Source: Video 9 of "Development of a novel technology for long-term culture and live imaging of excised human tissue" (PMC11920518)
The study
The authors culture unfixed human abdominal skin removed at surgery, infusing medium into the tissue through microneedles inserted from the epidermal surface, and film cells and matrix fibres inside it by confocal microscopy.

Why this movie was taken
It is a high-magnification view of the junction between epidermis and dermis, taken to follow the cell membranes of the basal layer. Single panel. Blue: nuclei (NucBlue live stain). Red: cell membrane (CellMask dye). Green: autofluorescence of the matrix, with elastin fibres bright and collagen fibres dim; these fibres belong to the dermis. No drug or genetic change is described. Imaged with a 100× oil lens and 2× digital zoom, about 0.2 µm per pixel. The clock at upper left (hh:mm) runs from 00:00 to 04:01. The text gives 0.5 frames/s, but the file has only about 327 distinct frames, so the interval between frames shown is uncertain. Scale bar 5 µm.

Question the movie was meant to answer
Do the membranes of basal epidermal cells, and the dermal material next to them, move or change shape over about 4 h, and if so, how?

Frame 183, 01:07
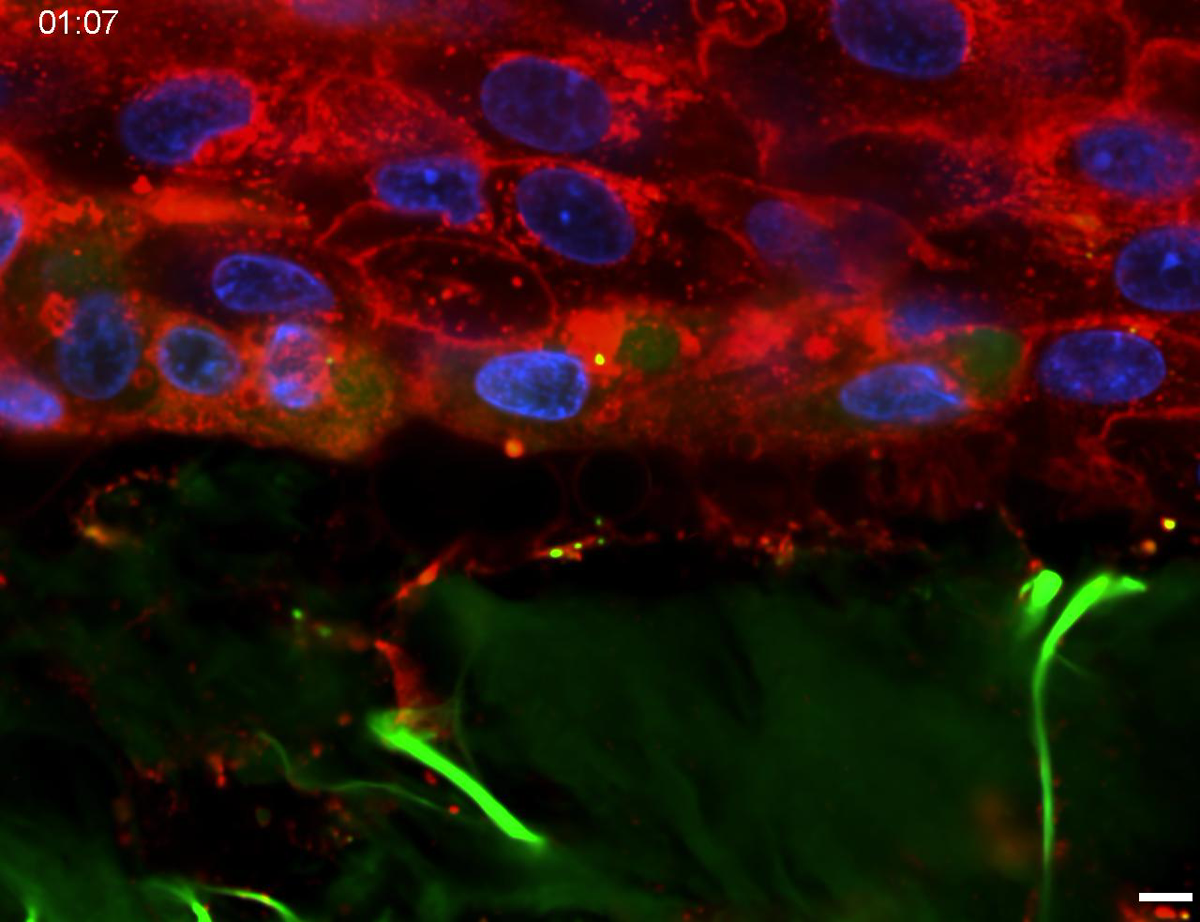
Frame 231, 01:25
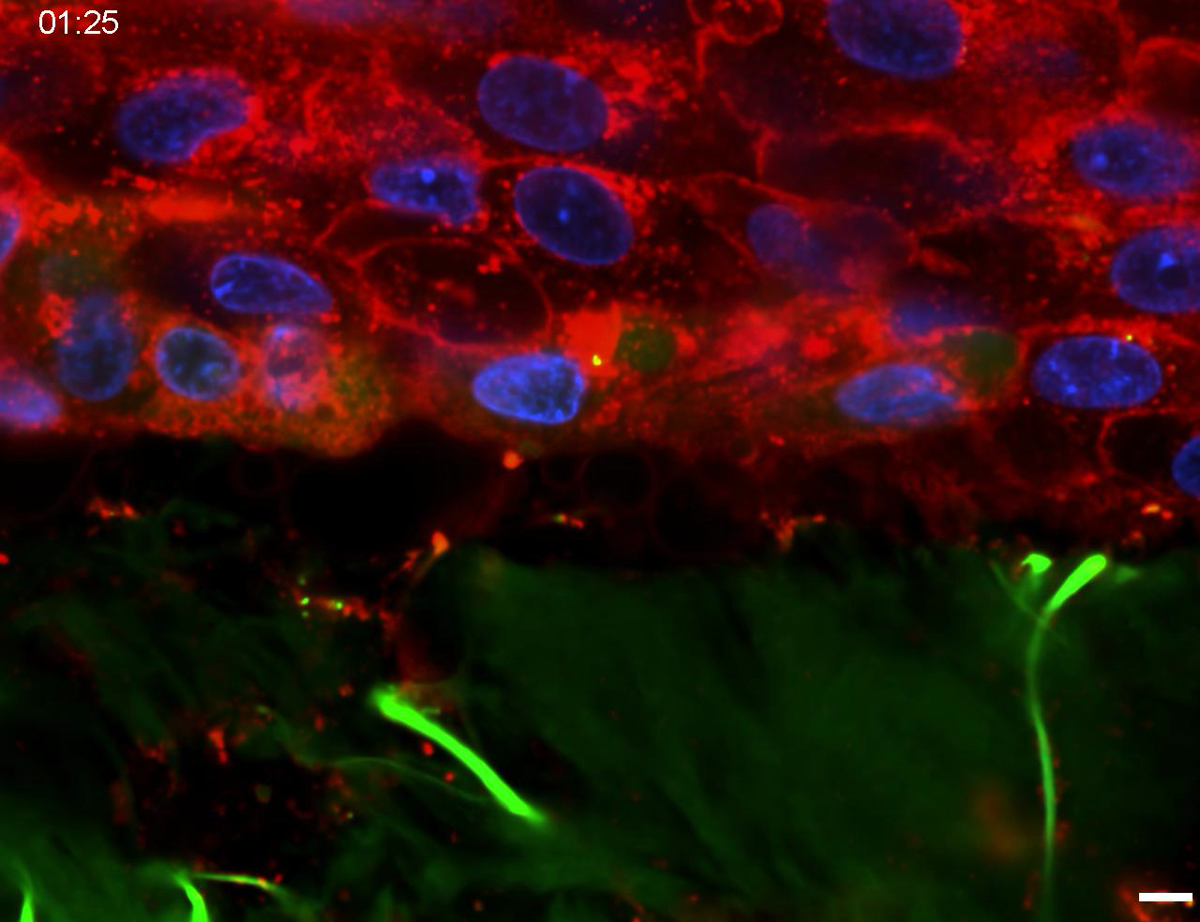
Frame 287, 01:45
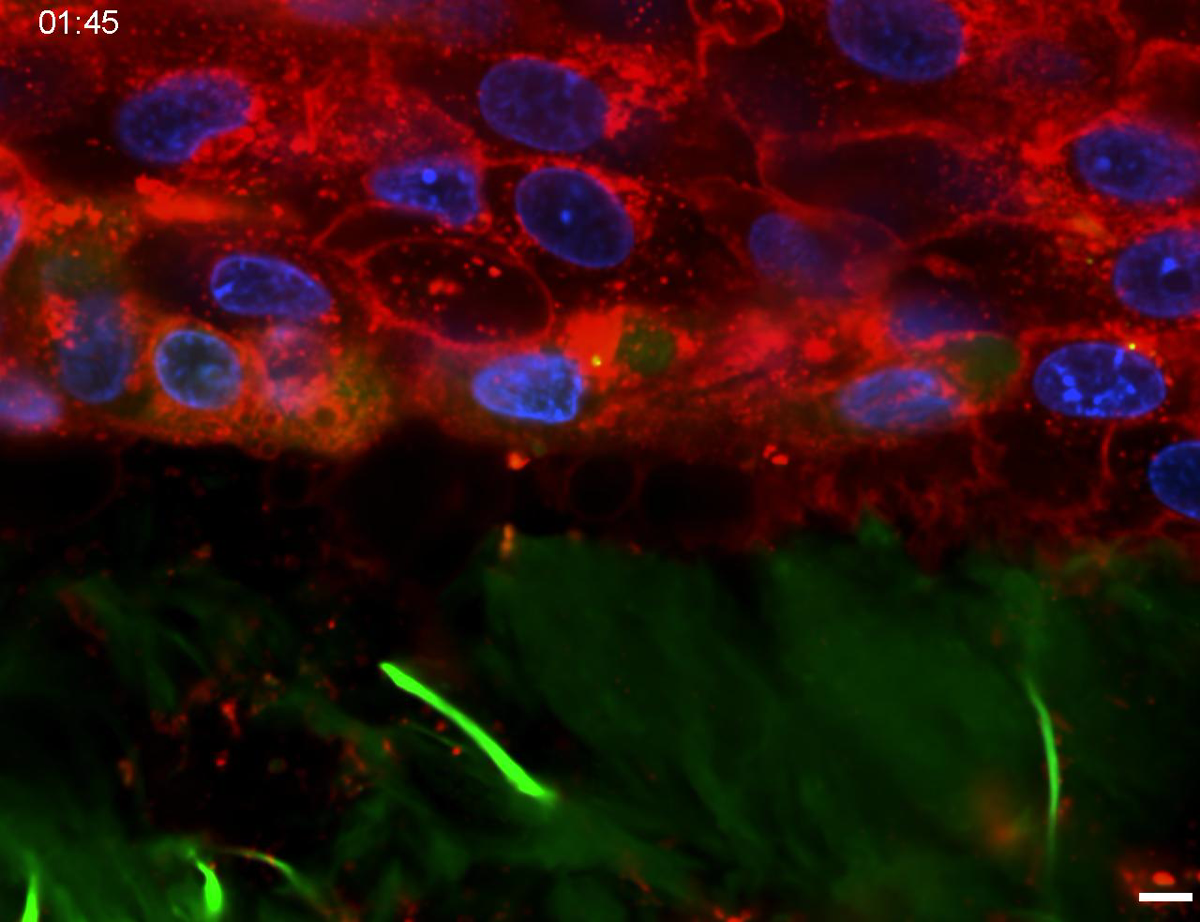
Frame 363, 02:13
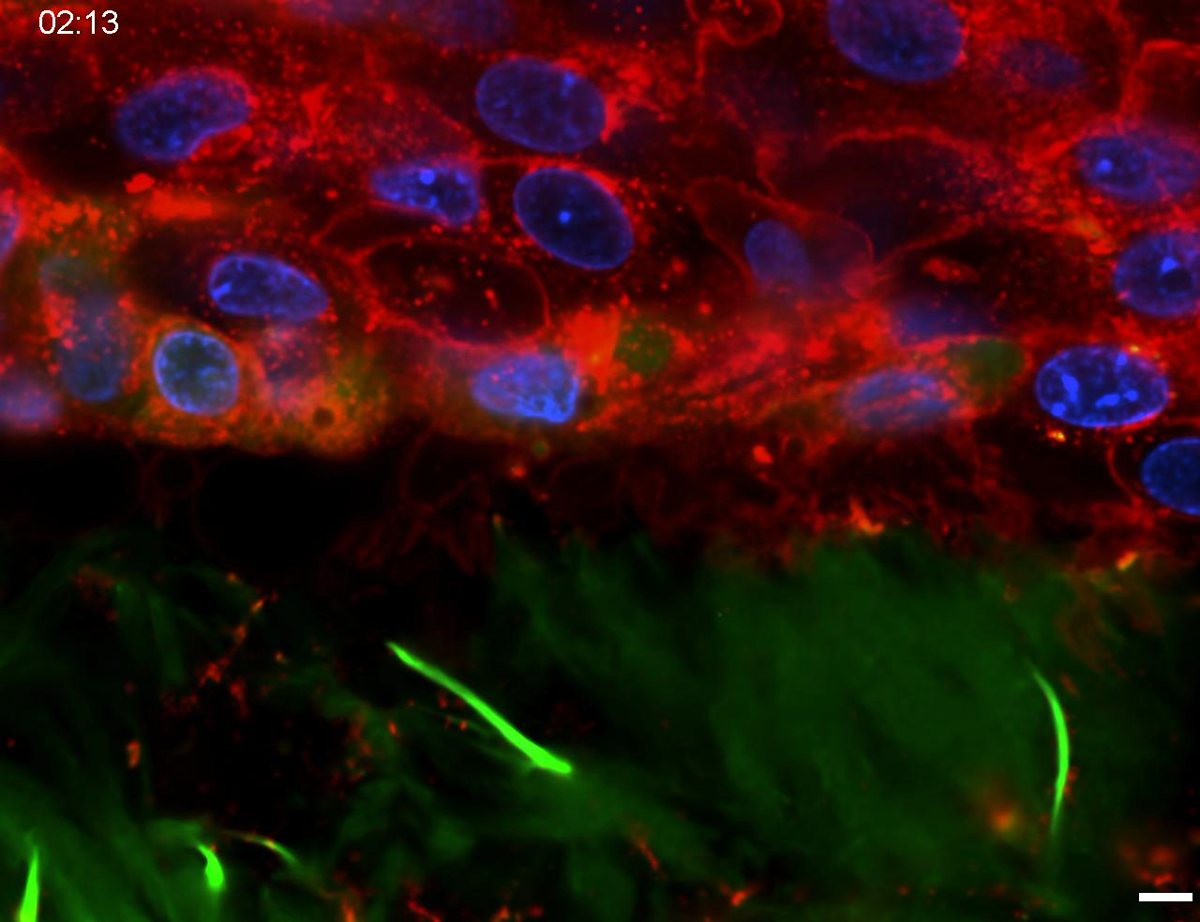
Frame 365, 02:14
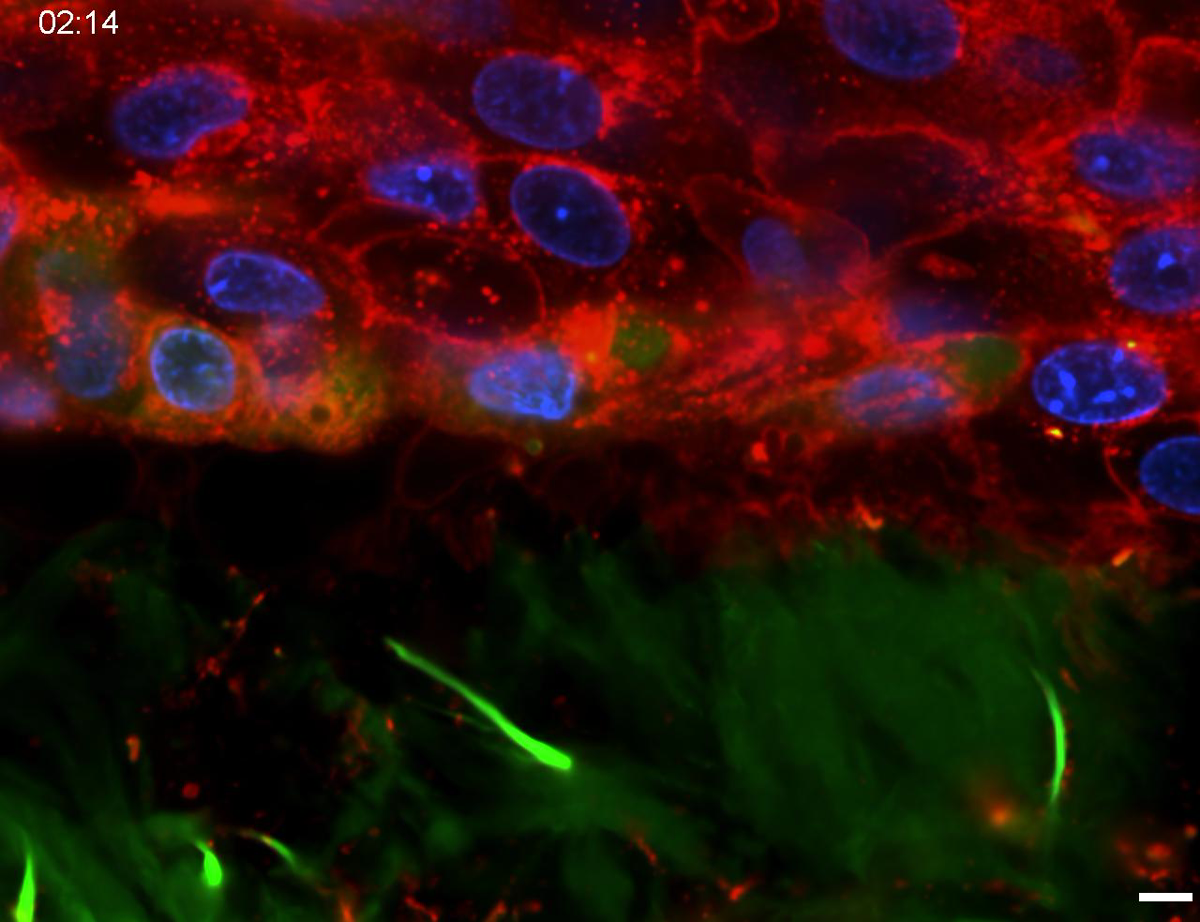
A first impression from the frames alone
Basal keratinocytes extend ruffling sheets and fingers from the surface that should be anchored, with folds moving toward the cell body. Seen: CellMask-positive pleats and fingers 3–7 µm long rearrange within minutes, while elastin, nuclei and upper borders keep their shape. The notes measured cell-ward fold movement of about 0.3–1 µm/min, more frequent than outward movement, against about 0.1 µm/min for the elastin rod. Known: basal keratinocytes in resting skin are normally held by hemidesmosomes and do not ruffle freely; lamellipodia and retrograde flow are typical of detached, spreading or wound-activated cells. Inference: loss of anchorage or excision has switched these cells to a wound-like motile state while their bodies stay in the layer. Loose membrane fluttering in fluid remains possible.

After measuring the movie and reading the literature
Basal skin-cell undersides churn; authors already report it
In one field of excised human skin, the undersides of the deepest epidermal cells reshape within minutes beside a gap above the dermis; the authors already published this as "retrograde flow", but the speed they print looks about eight times too high for the movie's clock, and in most time windows the folds move toward the cells no faster than the elastin fibres below.

First, what could not be tested. No actin label, inhibitor, fixed control, z-stack or adhesion stain exists for this field, and no other movie opened could test repetition (0 of 5). The evidence is one field.

Basal keratinocytes sit on a basement membrane and are normally held there by hemidesmosomes. Here a dark gap lies between them and the collagen, and membrane-stained pleats, fingers and round thin-walled profiles occupy it.

The fast reshaping is real in both regions measured. Over about five minutes in frames 187-363 ruffle patterns fall to a correlation of 0.43-0.46, while upper membranes hold 0.81-0.91, nuclei 0.98 and elastin 0.93-0.97. Noise is not the cause, because neighbouring frames match well. Section drift is slower but present: by ten minutes one elastin rod also falls to 0.43. After 170 minutes ruffle velocities are no more variable than elastin, so late ruffling rests on eye only.

Direction is weaker. Kymographs show folds rising toward the cells, and fast cell-ward steps outnumber outward ones, 15% to 7%; elastin shows the same bias, 7% to 3%. In the first reader's span the net difference from elastin is -0.012 µm/min [-0.035, 0.010]. Across eight windows ruffles led elastin in two, by about 0.03-0.04, matched it in five and lagged in one. Against this reading, collagen as reference gave a larger lead at 22-67 minutes, and the central region alone was faster than the rod, 0.161 against 0.110. The tracker recovers imposed shifts but can miss brief flows. I favour local two-way ruffling on top of a rising dermis.

This is already published. The paper reports extension toward the dermis and "retrograde flow-like" movement, titles the video for it and plots the kymograph. Its printed 2.4-5.8 µm/min does not fit its figure: four of four arrows give about 0.28-0.69 µm/min on the four-hour axis, with the same fastest-to-slowest ratio. The first reader's 0.3-1 µm/min fits the figure better. Cultured cells cover both ranges, so speed does not identify a mechanism.

The wound-like interpretation is plausible but untested: these cells are not seen to migrate and carry no marker here. Blebbing, fluid flutter and drifting folds remain possible.

Verdict: motion confirmed and already published; net retrograde flow beyond the tissue and a wound-like switch not established. What remains is a probable speed correction and a dermal-motion control.

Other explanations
1. Blebs or vacuoles of stressed basal cells, with folds as they collapse: about 20%, may coexist. For: round thin-walled profiles, roughly 5-7 µm by eye, at frames 181-297, in excised tissue. Against: finely pleated, fingered edges.

2. Loose membrane moved by fluid: about 10%. For: no net motion beyond elastin in 6 of 8 windows; medium is infused. Against: by eye, neighbouring patches change differently. Not tested by measurement.

3. A static folded membrane drifting through the section: about 10%. For: depth drift is real, elastin rod correlation 0.43 at 10 min; fine folds lose their pattern faster than broad objects under the same drift; late activity is not above elastin. Against: at 5 min ruffles are about 0.45 while equally membrane-stained upper borders and dermal debris keep 0.81-0.91.

4. A melanocyte, Langerhans or dermal cell supplies the sheets: about 5%. For: a red dermal cell body crosses this zone early. Against: activity is in two separate regions each about 30 µm wide.

On direction (separate question): rise of the dermis accounts for most of the mean cell-ward motion, about 60%; short bouts of true retrograde flow on top, about 50% (not exclusive).

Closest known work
PMC11920518 (source, opened): same movie, site, extension and cell-ward movement. What is left: a likely speed miscalibration and a dermal-motion control, both corrections rather than new biology.

PMC2535565 (opened at passages; nearest outside paper): retrograde actin flow in cultured cells, 0.5-7 µm/min in the lamellipodium and 0.05-2.5 in the lamellum. Printed and clock-based speeds both fit, so speed does not identify the mechanism. Differs: isolated spreading cells on a flat surface, actin labelled, cytochalasin tested.

Not opened, listing text only: PMC3914815 (collagen XVII loss alters mouse keratinocyte migration via PI3K/Rac1); PMC7810754 (basal lamellipodia during apoptotic extrusion); PMC6959339 (ex vivo human skin blister-wound model).

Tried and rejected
A first block-tracking run returned nothing. The next capped speed at about 1 µm/min and could not test the published rates; repeated up to 5.2 µm/min. Collagen as dermal reference was noisy (spread 0.2-0.6 µm/min) and disagreed with elastin early on; elastin was preferred and both are reported. Noise or compression rejected by one-frame correlations. Pure section drift is made unlikely, not excluded. File 8 is not a replicate: no membrane dye listed. Searches found no closer live human-skin example; absence from these searches is weak evidence.

